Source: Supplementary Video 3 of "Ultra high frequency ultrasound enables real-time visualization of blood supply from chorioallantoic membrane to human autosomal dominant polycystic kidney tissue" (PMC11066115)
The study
The authors place pieces of human kidney containing microcysts, from patients with autosomal dominant polycystic kidney disease, on the chorioallantoic membrane (CAM, the vessel-rich breathing membrane) of living fertilised chicken eggs, and use UHF ultrasound to study how the graft is supplied.

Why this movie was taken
It is the day 2 clip (label in frame) of a daily series over 7 days after grafting. Left: greyscale B-mode ultrasound section, 71 MHz, about 30 µm resolution, no contrast agent or Doppler; saline covers the CAM during imaging. Right: the same view, with a 'virtual angiography' computed inside the green box from accumulated absolute differences between successive frames, so brightness there reports change over time, mainly attributed to moving blood. Annotations are later overlaid: red, larger CAM vessels; cyan, microvessels. The scale at the right of each panel gives depth in mm. Clips were recorded for 6 s; no elapsed-time clock is identified, and playback speed is not stated.

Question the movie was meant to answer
Is there detectable blood movement in the graft and the CAM 2 days after grafting, and if so, where?

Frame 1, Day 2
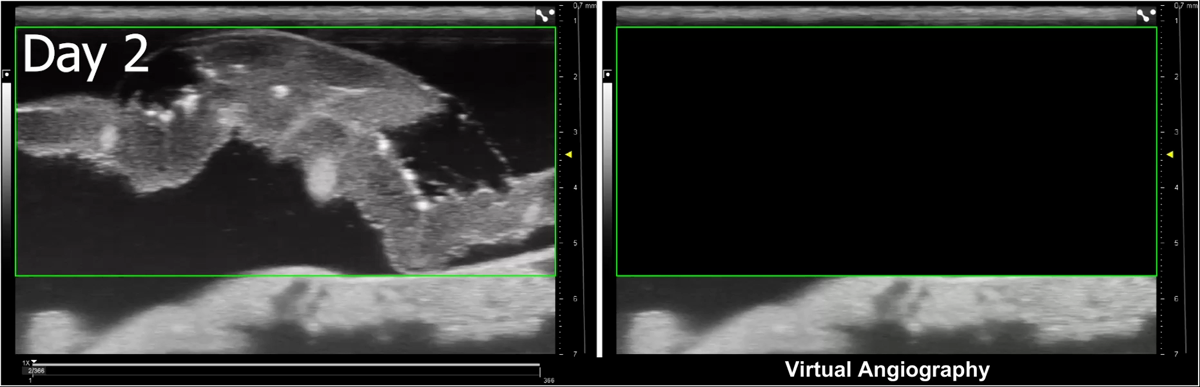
A piece of human polycystic kidney is resting on the chick's chorioallantoic membrane (CAM), living off a host it has only just met. The CAM carries embryonic blood through arteries, veins and a dense capillary sheet for gas exchange. A fresh graft has lost its own circulation, so its cells at first depend on diffusion, which sustains only a few hundred micrometres of tissue. In other CAM grafts, lasting supply comes from host vessels growing in or joining vessels already in the graft, usually over days. Day 2 therefore tests whether moving blood has reached the kidney tissue or remains in the membrane.

Here the graft is probably the domed, speckled tissue on top, closely apposed to a thickened, folded CAM along part of its underside. It is flanked on both sides by echo-poor gaps, each roofed by a thin film running from graft to membrane. They are probably trapped saline or exudate, though a thin-walled cyst cannot be excluded. The dark space below is probably allantoic fluid, above deeper egg or embryonic tissue. Bright ovals within the CAM, the largest under the graft, are probably larger vessels in section, since chick red cells are nucleated and scatter strongly at this frequency. Structure alone cannot show perfusion, and the angiography map is empty because frame differences have barely begun to accumulate, so it says nothing yet about flow.

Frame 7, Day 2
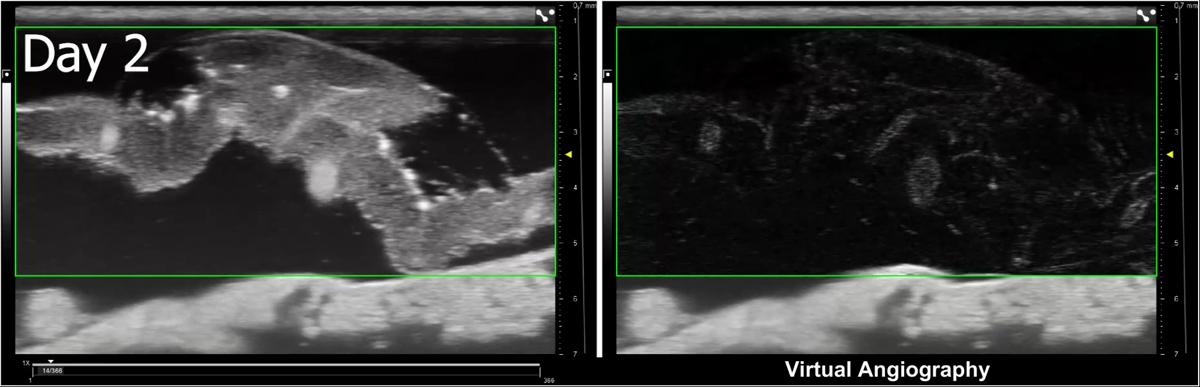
The embryo's heart is driving blood through the CAM, and the flow already outlines the host's vessels. The bright ovals in the membrane, including the largest under the graft, fill with speckle across their whole width while their walls stay put. Scatterers passing through the lumen, most likely nucleated chick red cells, would do this, which strengthens the earlier reading of these ovals as vessels. An oblique band where the graft meets the folded CAM also fills in, probably a host vessel cut lengthwise, and fainter curved lines suggest smaller branches in the membrane.

The kidney tissue gives mostly weak, scattered speckle, with one faint line beginning to emerge across the dome, too broken as yet to call a vessel. Slow microvascular flow may need longer accumulation, so this does not show that the graft is unperfused. The brightest edge, on the deep tissue below, comes with a lift of that tissue by about a third of a millimetre, probably embryo movement, so it is not evidence of blood flow.

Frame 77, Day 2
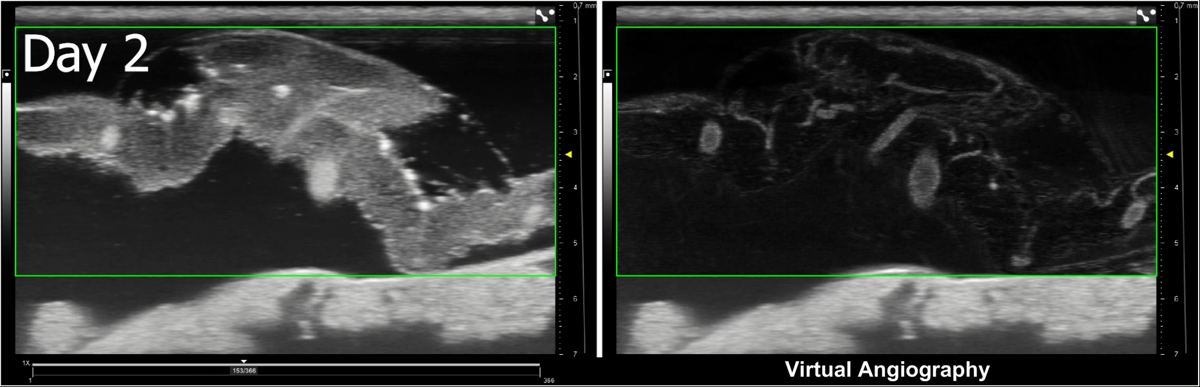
Blood is very probably moving inside the dome, as well as in the CAM. Early scattered speckle has joined into narrow continuous lines: a long one that bends back at the graft's tapered end, and fainter ones beneath its upper surface. Short, branched segments also appear where its base meets the membrane. Red cells repeatedly following fixed microvessels would build such lines, while drifting particles in the fluid below mostly average out. The lines settle early and then hold their course, so this is detection of existing paths, not vessel growth.

For part of its length the long line runs beside a bright tissue interface, where slight motion could mimic flow. Yet its speckle is renewed from one frame to the next, at the bend almost as fast as in the large vessels, whereas equally bright static interfaces keep theirs. That favours moving cells over a shifting edge, though their source, ingrown or joined vessels, is unresolved. The line along the dome's upper surface lacks this renewal and may be only an edge.

The large CAM vessels keep their positions and are filled throughout, brighter at the rim than in the core. The deep tissue peaks and then drops by about 0.6 mm, probably as the embryo moves, and beats regularly at about 3.5 per second if the counter spans 6 s. That fits the embryo's heartbeat, since chick embryos run at about 160–300 beats per minute [PMC7472362].

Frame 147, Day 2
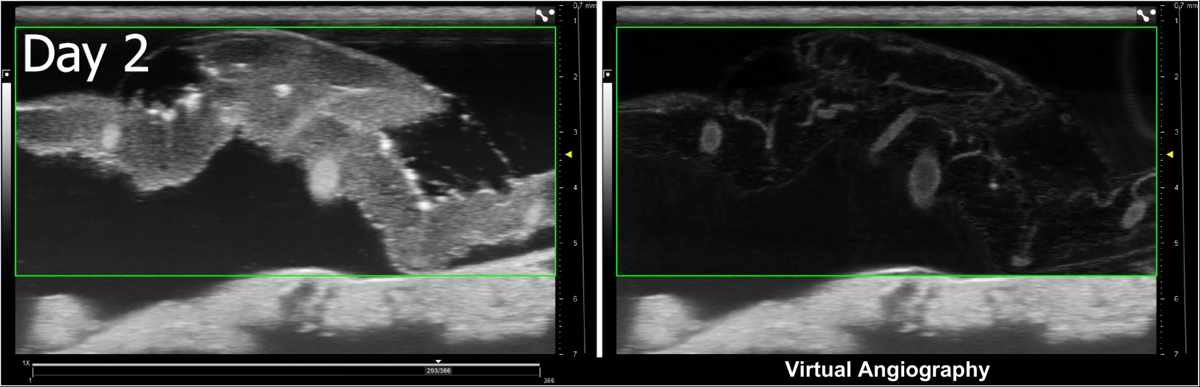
Host circulation continues steadily through the CAM: the large vessels, including the one under the graft and the oblique vessel at its base, keep their positions and stay filled, with rims still brighter than cores. The narrow lines in and around the kidney tissue also persist without extending or branching. If the 366-frame counter spans the 6 s recording, about 2.3 s have passed, far too short for vessel growth. Persistence alone could come from a slightly moving tissue edge, but the long line's speckle keeps being renewed while static interfaces hold theirs, so repeated traffic along a microvessel inside the dome is the better reading.

A speck sinking through the saline beside the graft draws a thin arc that then fades. One particle can thus briefly mimic a vessel, so persistence and position within tissue matter.

The deep tissue shifts back and forth about eight times at a steady rate, 3.5 per second if the counter spans 6 s. This is most likely the embryo's heartbeat passing into the tissue beneath the fluid: too regular for spontaneous body movements and much faster than amnion contractions are usually described. A rounded lobe moves by about 0.15 mm with each beat, while the CAM and graft move by only a few micrometres.

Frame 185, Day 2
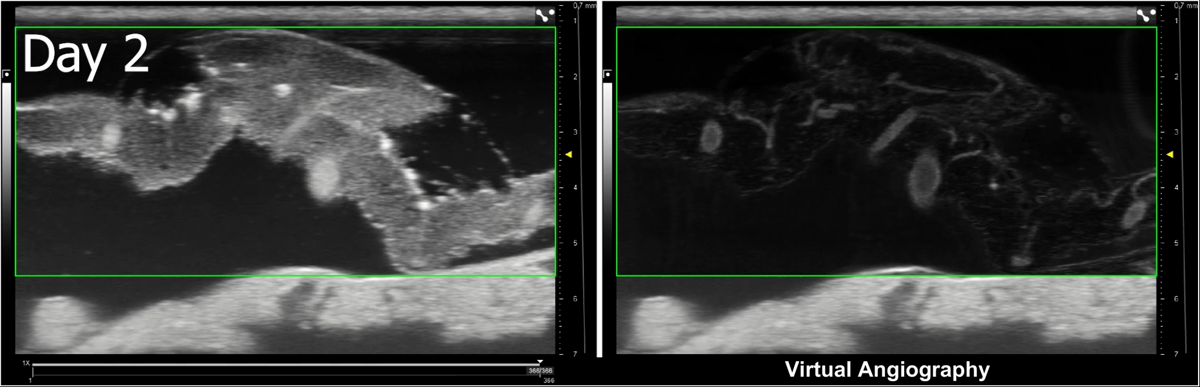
The host circulation is unchanged over this last stretch, roughly 1.2 s if the counter spans the 6 s recording. The CAM's large vessels and the oblique vessel at the graft's base stay filled, rims brighter than cores, and the fine lines in and around the kidney tissue neither extend nor branch. By the end, day 2 shows clear flow in the membrane and very probable microvascular flow along the long line inside the dome; other lines in or bordering the graft are less certain. It cannot show whether host vessels have grown in or joined the kidney's own.

Below the membrane, two specks brighter than many fainter ones sink through the probable allantoic fluid without leaving a lasting track. They are possibly urate or cell debris, since the allantois stores embryonic waste. The lower one slows and drifts sideways as it nears the deep tissue, which gives another four or so beats at the same steady rate. Fluid stirred by that beating may add to settling. The CAM stays nearly still meanwhile, so gross tissue displacement is unlikely to explain its filled vessels.

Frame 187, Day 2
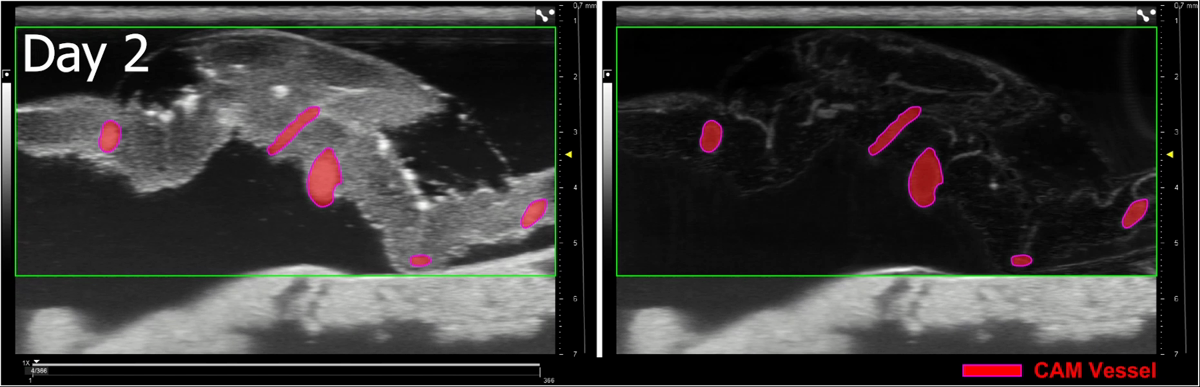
The biology has not advanced here: the recording has restarted while the completed flow map stays in place, so the small jump in the deep tissue is not an embryo movement. The authors now mark five larger CAM vessels, supporting the earlier reading of the ovals and the oblique band as host vessels. The fifth, not singled out before, lies at the tip of the lowest membrane fold.

These are probably allantoic arteries or veins, though this map cannot separate the two or give flow direction. The largest section, roughly 0.6 by 1 mm, lies under the graft, and the oblique vessel rises to within about 0.4 mm of the long line in the dome. Host blood is therefore close to the kidney tissue, but no connection shows in this plane. Diffusion from such a vessel would reach only nearby cells, so the finer, still unmarked paths matter most for supplying the graft.

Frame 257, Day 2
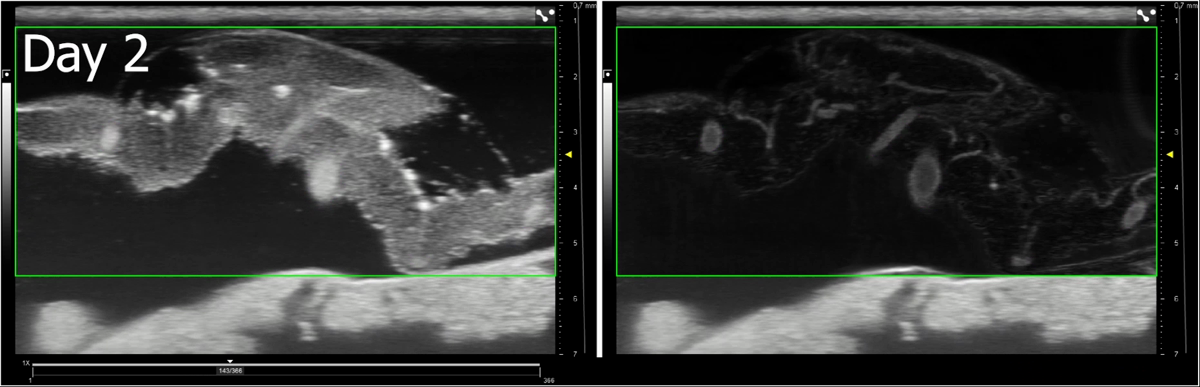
The host circulation shows nothing new, because the same few seconds are replaying under a finished flow map. The unchanging fine lines in and around the kidney tissue therefore add no further evidence of perfusion.

The replay does show the embryo side of the system more clearly. Early on, the rounded lobe of the deep tissue lifts by nearly half a millimetre and drops below its starting level in under a second, if the counter spans 6 s. A brief jerk like this fits spontaneous embryo motility, probably better than a slow amnion contraction. On top of it runs a smaller, regular beat of about 3.5 per second, most likely the heartbeat. The graft and CAM hardly move, so the probable allantoic fluid seems to cushion them.

With the markings blinking off, the two clearest CAM ovals again show a brighter rim than core. The change at the rim does not rise and fall with the heartbeat, so wall pulsation is an unlikely cause. In the core the speckle is renewed almost completely between frames, while toward the wall it carries over more, as slower red cells near the wall would give. Compression of the brightest echoes in the core may also contribute.

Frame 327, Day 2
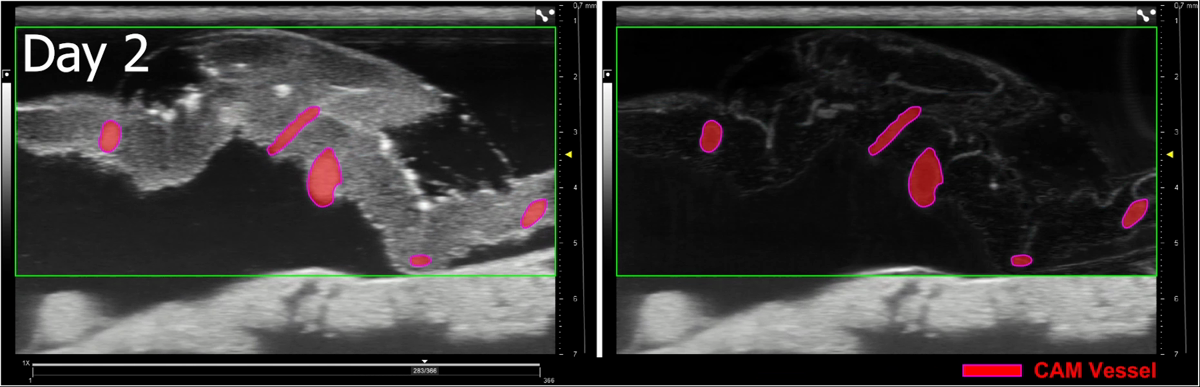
The living system does nothing new in this replay, but the authors' microvessel tracings now propose how the graft is supplied. They draw a loop through the upper dome that includes the long line, and join its bend to the upper end of the oblique CAM vessel. If correct, chick blood would already reach the kidney tissue by day 2, through ingrown host vessels or joined kidney vessels. Joining is plausible: after about a week on the CAM, human polycystic kidney contained chick red cells inside human-lined vessels [PMC9330914].

The support is uneven. Without the tracing, the long line and its bend are distinct and their speckle keeps being renewed, as blood flow would do. The proposed link is only faint, broken streaks, and the loop's upper limb follows the dome's edge; both largely keep their speckle, so neither is shown to carry flow. The winding path toward the lowest fold likewise joins a clear segment, a bright spot and fainter traces. At about 30 µm resolution, true capillaries are probably unresolved, so the traced paths would be arteriole- or venule-sized, and exchange with kidney cells remains unseen.

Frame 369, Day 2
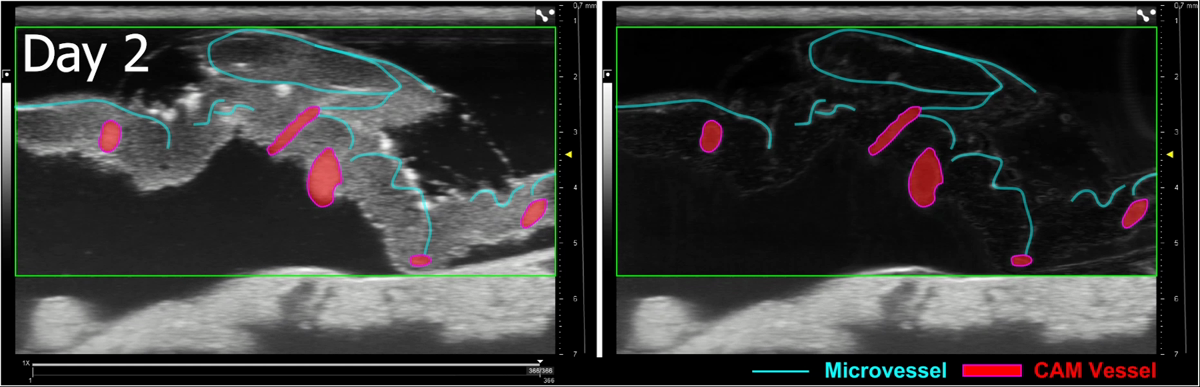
The replay ends with the host circulation and the completed flow map unchanged, so day 2 answers the question only partly: the CAM carries moving blood, the dome very probably does too along the long line, and their connection remains inferred. One traced microvessel follows the CAM's upper surface away from the graft, then dips into the membrane. In normal CAM the capillary sheet lies just beneath that surface, so the position is plausible. Without the tracing, however, only the dipping end is distinct and has renewing speckle; the surface stretch could be edge motion.

The same two specks sink again through the probable allantoic fluid, at about 1–1.5 mm per second if the counter spans 6 s. A single cell should settle far more slowly, so dense urate clumps or large aggregates are more likely, perhaps helped by fluid currents. The deep tissue replays its steady beat of about 0.15 mm, leaving the graft and CAM almost undisturbed.

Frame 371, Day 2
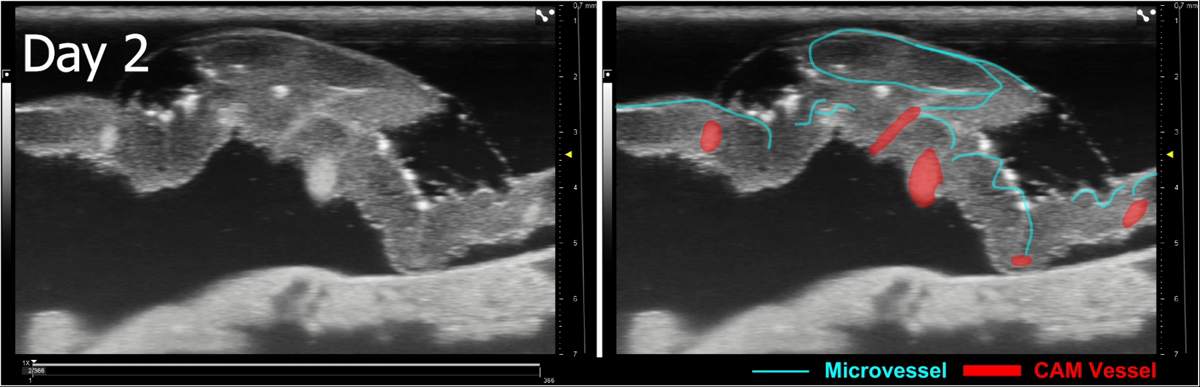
The living system does not advance here: the same recording starts again, so the deep tissue's change of position is not an embryo movement. With the flow map removed, the tracings can instead be compared with the tissue itself.

Four of the five marked CAM vessels match bright, lumen-like sections, as expected for blood packed with nucleated red cells; the one at the fold's tip has no such clear counterpart and rests mainly on the flow map. The oblique vessel continues into a bright arch over the largest vessel, and a traced microvessel follows part of its descending side. This could be one curving host vessel, but most of that side showed little renewal of speckle in the recording, so much of it may be the graft–CAM interface.

In the dome, the loop encloses a darker but still speckled region. Its upper limb hugs the dome's edge and may outline a tissue compartment rather than a vessel. Its lower limb, the long line, passes just below a bright interface for only about half a millimetre and elsewhere crosses ordinary tissue, so an edge cannot explain all of it. Blood movement inside the dome therefore remains very probable, and its source unproven.

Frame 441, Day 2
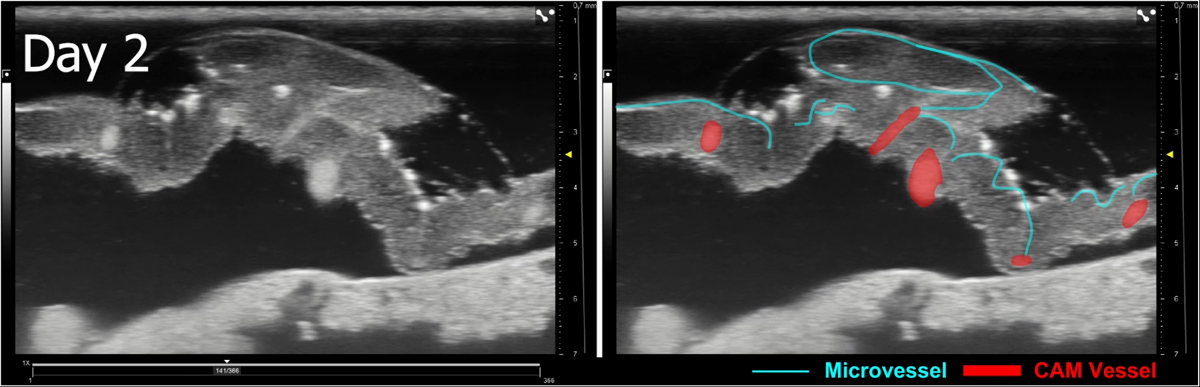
The host and graft show no new activity, because this is the same embryo movement seen in the earlier replays. Without the flow map, its form is clearer: the deep tissue does not simply rise as one block. The rounded lobe beneath the membrane lifts by nearly half a millimetre, while the neighbouring slope rises less, then both drop back below their starting level. Extra dark spaces appear within the tissue during the movement, so it probably rolls or bends through the imaging plane. A few faint specks in the fluid drift sideways during it, suggesting that the fluid is pushed along. An embryo moving a body part could do this, but yolk sac or amnion pushed by the embryo is also possible.

A second, rhythmic motion runs through and outlasts the jerk: about eight beats, roughly 3.5 per second if the counter spans 6 s, most likely the embryo's heartbeat. The lobe and slope move in opposite directions with each beat, so the heart rocks this tissue rather than lifting it.

The graft and CAM stay still to within about 0.02 mm, and the tracings stay aligned with them. Deep movement therefore probably did not create the microvessel paths.

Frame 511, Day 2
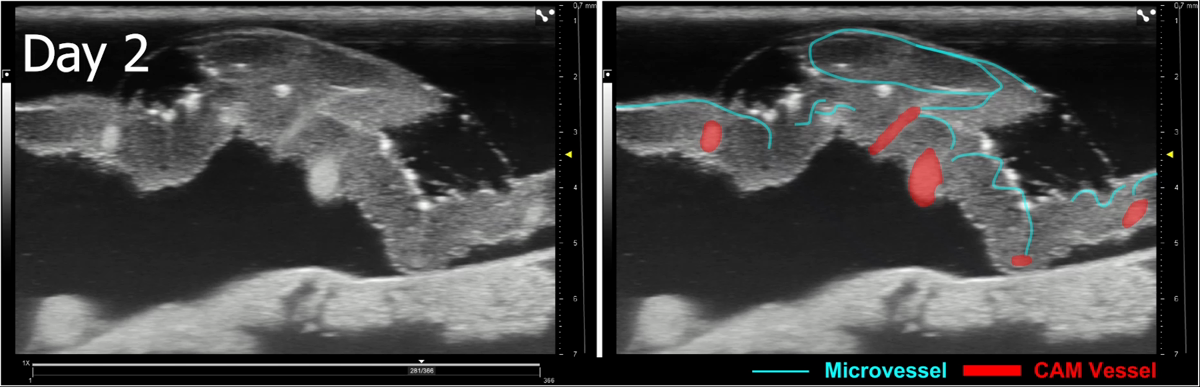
The graft and its host circulation do nothing new in this roughly 2.3 s of the replay (if the counter spans 6 s). The large CAM vessels keep their size and place, and the tracings still sit over the same tissue.

Only the embryo side keeps moving, and it does so to a rhythm. The rounded lobe beats about eight times, by roughly 0.15 mm each, while its mean level creeps up by about 0.1 mm as it recovers from the earlier jerk. The neighbouring slope moves in the opposite direction on every beat. Dark clefts within the deep tissue change from one patch to two slits and back once per beat, so each cycle brings slightly different fluid-filled folds into the plane. At about 3.5 per second, or 210 per minute, this fits a chick embryo's heart rate [about 160–300 per minute, PMC7472362]; spontaneous limb or amnion movements would not be so regular. Whether the moving tissue is the embryo itself or yolk sac shaken by it cannot be told here.

The CAM stays almost still above the fluid, so the heartbeat reaches the graft mainly as blood flow rather than shaking. These frames add no new evidence for or against its blood supply.

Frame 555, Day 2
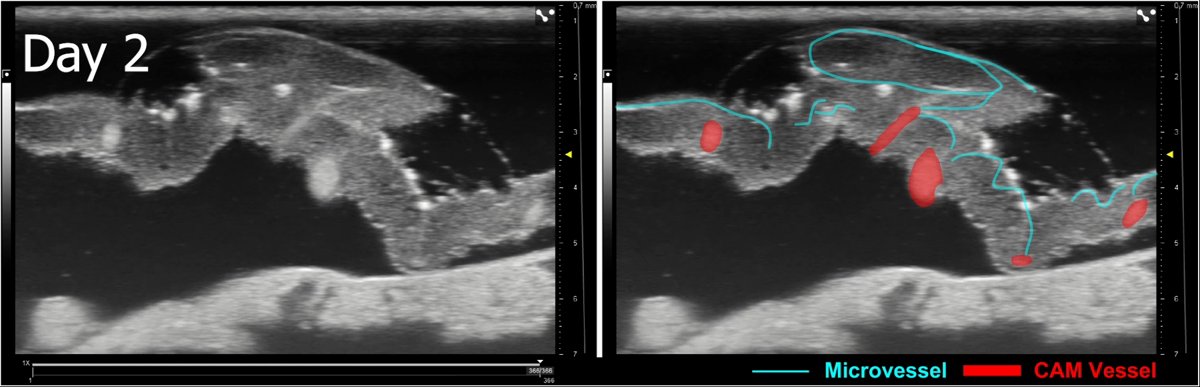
The recording ends with host and graft unchanged. The large CAM vessels and the tissue beneath the tracings stay in place for about 1.4 s, if the counter spans 6 s.

The same two bright specks, possibly urate clumps or aggregates, sink through the allantoic fluid at 1–1.5 mm per second, among fainter ones. They become clear a few tenths of a millimetre below the membrane's underside, so they may have been shed there, or simply entered the plane. The lower one slows and drifts sideways, and the upper one also slows.

Below them, the heartbeat continues: the rounded lobe rises and falls about five more times by roughly 0.15 mm, with the neighbouring slope moving the opposite way. This rocking at about 3.5 per second shows that the host's heart is beating steadily while blood fills the CAM.

Day 2 therefore leaves clear blood movement in the CAM, very probable flow along one line inside the dome, and weaker paths around it. Whether host blood enters kidney vessels remains unproven; later days could test whether these paths persist or extend.

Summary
The chick embryo's heart perfuses the CAM, on which the human kidney graft rests after losing its own circulation. In this single 6 s recording from day 2, which is then replayed, scatterers, most likely nucleated chick red cells, build up the large CAM vessels first. One lies directly under the graft and an oblique one at its base. Narrow lines in and around the dome settle within the first second or two and then keep their course. The map shows existing paths, with no visible vessel growth.

The authors' tracings later join some of these lines into a proposed route from CAM to graft. Meanwhile the deep tissue lifts by up to about half a millimetre early in the clip, probably with an embryo movement. Throughout, it also beats regularly, about 21 times in the clip, or roughly 210 per minute if the counter spans 6 s. This is most likely the embryo's heartbeat. Graft and CAM stay still to within about 0.02 mm above the allantoic fluid. Each replay repeats the same few seconds, so it adds no new time.

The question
Yes for the CAM, and very probably for the graft. In the CAM, the large membrane vessels fill in while their walls hardly move, most match bright, lumen-like sections in B-mode, and their speckle is renewed between frames. In the dome, the long line that bends back at the tapered end behaves similarly: its speckle is renewed, fastest at the bend, whereas equally bright static interfaces keep theirs. It runs beside an interface for only about half a millimetre, so edge motion does not explain it. This assumes that the dome is graft rather than overgrown membrane. The traced loop's upper limb and its link to the oblique CAM vessel lack such renewal and remain unproven. The frames with tracings show the authors' interpretation, not independent evidence. Flow direction, ingrowth and joining to kidney vessels remain unresolved, although chick red cells have been found in human vessels of such grafts after about a week [PMC9330914].

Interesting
1. The deep tissue rocks with a steady beat: a rounded lobe moves by about 0.15 mm while the neighbouring slope moves the opposite way, and dark clefts open and close in step. The rate lies within the chick embryo's heart-rate range of about 160–300 per minute [PMC7472362], and the day 1 and day 3 clips beat at about 175 per minute. Confidence is high that this is the heartbeat, low on which tissue is moving. Simultaneous ECG or Doppler of the heart would test it.

2. The CAM beside the graft is about 1 mm thick in places, whereas ungrafted CAM in histological sections measured about 0.05–0.12 mm [PMC13284325]. Oedema, stromal growth or inflammation responding to the graft could cause this, though oblique sectioning or folding would exaggerate it, and fixation shrinks tissue. Confidence is moderate. Ungrafted and sham-treated CAMs, imaged daily and then sectioned, would test it.

3. The two clearest CAM ovals have a brighter rim than core in the accumulated map, early and throughout. The rim signal does not follow the heartbeat, so wall pulsation is unlikely; slower red cells near the wall or compression of the bright core echo fit better. The pattern is clear, its cause uncertain. Faster recordings with Doppler could separate these.

4. Two bright specks, among many fainter ones, sink through the probable allantoic fluid at roughly 1–1.5 mm per second, too fast for single settling cells. They may be urate clumps or cell aggregates, possibly shed from the CAM. Confidence in their identity is low. Fluid sampling with polarised-light microscopy and cell staining, compared with ungrafted eggs, could identify them.

